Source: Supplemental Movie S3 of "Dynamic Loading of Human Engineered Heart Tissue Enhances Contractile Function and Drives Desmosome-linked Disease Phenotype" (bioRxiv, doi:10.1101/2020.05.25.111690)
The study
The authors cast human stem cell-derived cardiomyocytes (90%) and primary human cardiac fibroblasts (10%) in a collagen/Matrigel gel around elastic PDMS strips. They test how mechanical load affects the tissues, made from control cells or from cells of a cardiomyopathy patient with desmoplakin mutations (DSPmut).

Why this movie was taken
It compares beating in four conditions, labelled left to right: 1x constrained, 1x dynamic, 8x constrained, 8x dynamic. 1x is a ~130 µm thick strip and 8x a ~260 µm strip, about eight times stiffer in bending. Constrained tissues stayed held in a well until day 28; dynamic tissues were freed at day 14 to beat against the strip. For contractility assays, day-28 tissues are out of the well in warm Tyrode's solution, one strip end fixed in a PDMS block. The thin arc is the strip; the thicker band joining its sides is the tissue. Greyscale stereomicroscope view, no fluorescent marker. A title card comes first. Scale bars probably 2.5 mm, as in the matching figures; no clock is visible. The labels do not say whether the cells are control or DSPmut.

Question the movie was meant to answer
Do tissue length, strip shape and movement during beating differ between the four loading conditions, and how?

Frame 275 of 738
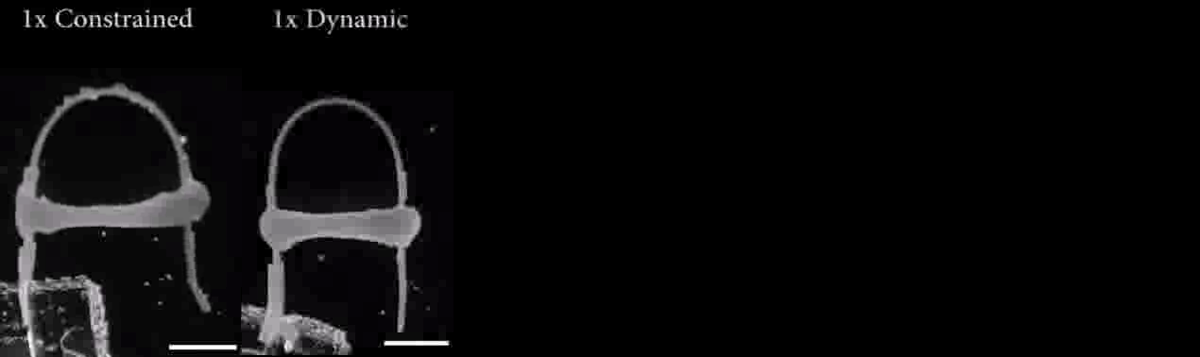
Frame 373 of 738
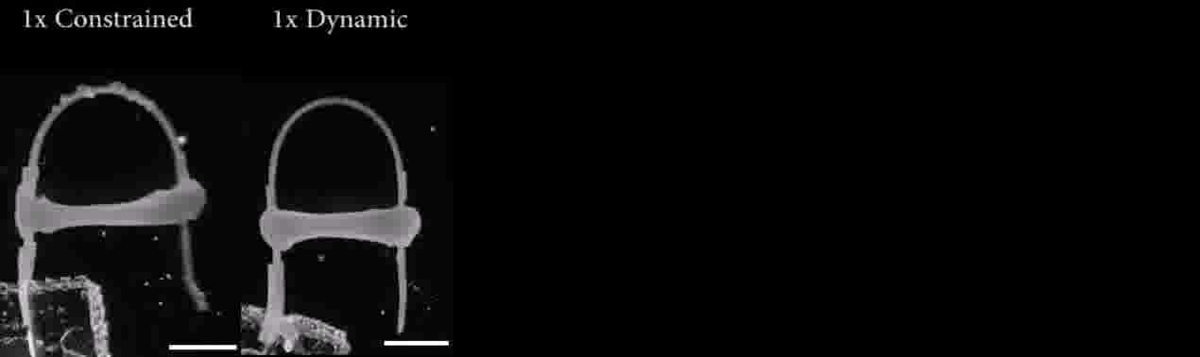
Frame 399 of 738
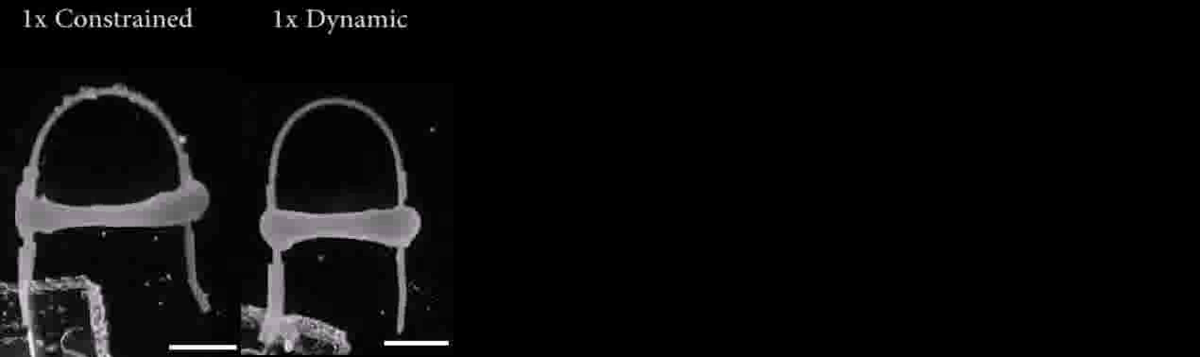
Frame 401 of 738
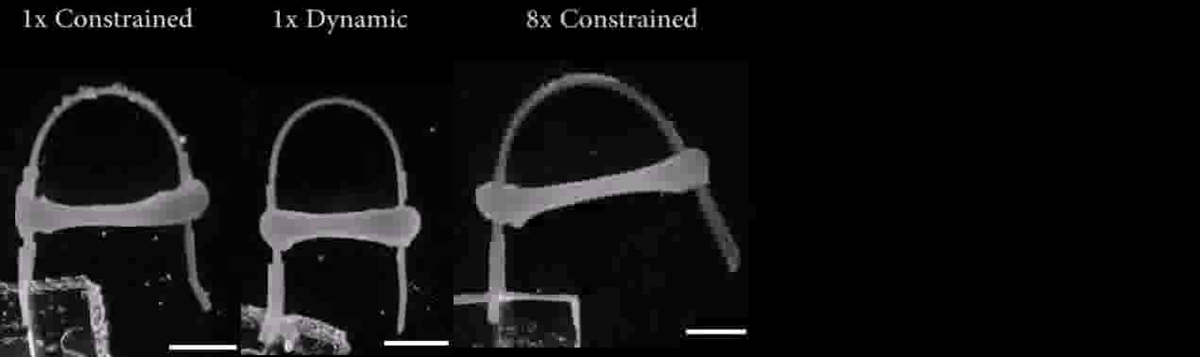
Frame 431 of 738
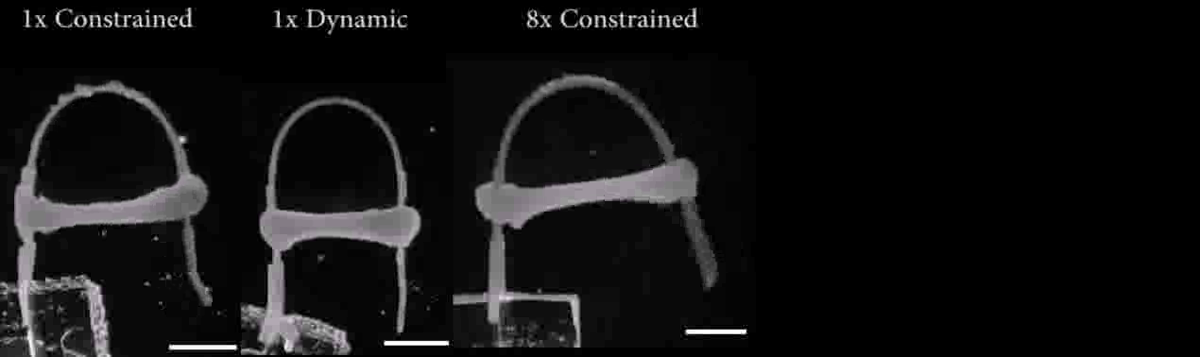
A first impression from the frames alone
Freedom to beat goes with opposite resting lengths on thin and thick strips, widening a small gap into a large one. Seen: the constrained tissues rest at about 6 (1x) and 8 mm (8x), a gap of about 2 mm; the dynamic tissues rest at about 5 and just under 12 mm, a gap of about 7 mm. From the background: constrained tissues were held until day 28, so their gap may mainly be the acute balance with the strip after release. The dynamic pair had two weeks to remodel. Inference: remodelling could have positive feedback, with a short slack muscle compacting further and a stretched muscle yielding or adding length. A simple stiffness effect would not predict the sign change. Each condition is one tissue, so chance variation or different cell lines could produce it.

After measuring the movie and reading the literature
Stiff strips lengthen freed heart tissue, soft shorten
Heart-muscle strips freed for two weeks end up shorter than held ones on a soft spring and longer than held ones on a stiff spring; the paper already plots this, and a self-reinforcing process is neither needed nor tested.

What was not tested comes first. There is no length time course after release, only two strip stiffnesses, and no free but non-beating tissue. Any cause is inference from day-28 endpoints.

A heart-muscle tissue tied across a bent elastic strip rests where its pull balances the strip's push. The first reader saw that tissues freed for two weeks rest shorter than held ones on a thin strip and longer on a thick one. This is correct in 4 of 4 tissues, one per condition: about 6.1 (1x constrained), 5.0 (1x dynamic), 7.8 (8x constrained) and 11.8 mm (8x dynamic) by the movie's bars. Diastole is flat between beats in all four. Span divided by the strip's own arc needs no bar and gives the same order: 0.52, 0.42, 0.61, 0.91.

The paper already states and plots it (Fig. 2B; text) and repeats it in control and mutant tissues (Fig. 6F). All 3 plotted sets cross in the same way, with a difference of gaps of 3.3-5.3 mm read by eye and bars that are SD. Fig. 4A's four tissues follow the same order. The movie probably overstates the size: its 8x dynamic tissue is over 2 SD above the Fig. 2B mean, or its bar is off. Fig. 2A's bar gives 8.7 mm for what seems the same recording.

The interpretation is partly supported. Opposite endpoint shifts are real, and the held tissues' small gap is plausibly acute stretch from the 6 mm well. Feedback is not needed: the sign reverses if the strip forces lie either side of what the tissue resists. The strip's force falls as the tissue lengthens (Fig. 1E), which is restoring, and mutant 8x stress is about equal held and freed (Fig. 6H). Evidence against my simple account: freed tissues do not reach one common stress (about 1 v 18 kPa, Fig. 2E), and control 8x stress rises with freedom. My index showing that a buckled strip could amplify lengthening assumes constant volume, which the measured widths do not support.

Related papers: dynamic auxotonic loading lengthens microtissues while tension is restored (PMC7203149); imposed stretch adds length by growth (PMC8120210); stiffening posts in place did not change length (PMC3505530).

Verdict: real and replicated, already in the source paper; the feedback idea is untested and unlikely. Low interest.

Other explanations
1. Positive feedback with two stable lengths (about 8%). For: control 8x stress rises with length; the one DSPmut tissue in S4 ends nearly straight. Against: restoring force curve, unchanged 1x stress, DSPmut 8x stress unchanged. Only 2 stiffnesses and 1 endpoint.
2. Strip-geometry effect as the main cause of the large 8x gap (about 15%): near-constant buckling force turns small tension differences into large length differences, capped by the arc. For: flat curve in Fig. 1E. Against: not tested with other strips.
3. Beating itself, rather than release, drives it (about 5% as sole cause; cannot be separated here): no free arrested tissue.
4. Chance or cell line (under 2%): difference of gaps 3.5, 3.3 and 5.3 mm in 3 of 3 sets; rough t 5.3, 7.1, 11.1 from values read by eye, with bars stated to be SD. Not the authors' test: they do not report the interaction in the passages read. DSPmut caution: about half of 8x dynamic tissues broke at day 14, so that group is survivors.
5. Scale or display artefact: rejected for order, not for absolute mm.

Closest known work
Nearest: the source preprint (opened), same result; nothing in the observation is new.
PMC7203149 (opened), Walker 2020: microtissues under fast oscillatory auxotonic load soften and progressively lengthen while mean tension returns to its set point. Differs: short-term imposed stretch in microtissues, no reversal with load.
PMC8120210 (opened): three weeks of imposed progressive stretch doubles cardiac tissue length through cardiomyocyte growth; 7/20 ruptured at the highest rate. Differs: length imposed, no freely shortening arm.
PMC3505530 (opened), Hirt 2012: 12-fold stiffer posts, resting length no different from control. A counter-example to stiffness alone changing length; differs because posts were stiffened in place.
PMC12713643 (opened): 2025 review citing the published source for its disease result; nothing on length divergence in the passages read.
Left as new: only the untested feedback idea.

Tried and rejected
Unsettled diastole or drift: rejected in 4 of 4 traces. Scale-bar artefact for the ordering: rejected by span/arc. Automatic arc tracing of the 8x strips failed and was replaced by hand-seeded, brightness-refined tracing. Single set tension for all freed tissues: rejected by Fig. 2E. Absolute lengths from S1 and S4: not used, arcs disagree (9.3, 9.3 and 11.5 mm). Corrected from my first draft: error bars are SD, not unstated. Searches for length bistability or necking in cardiac tissue on elastic strips found nothing closer; this covers only openly indexed titles and abstracts.

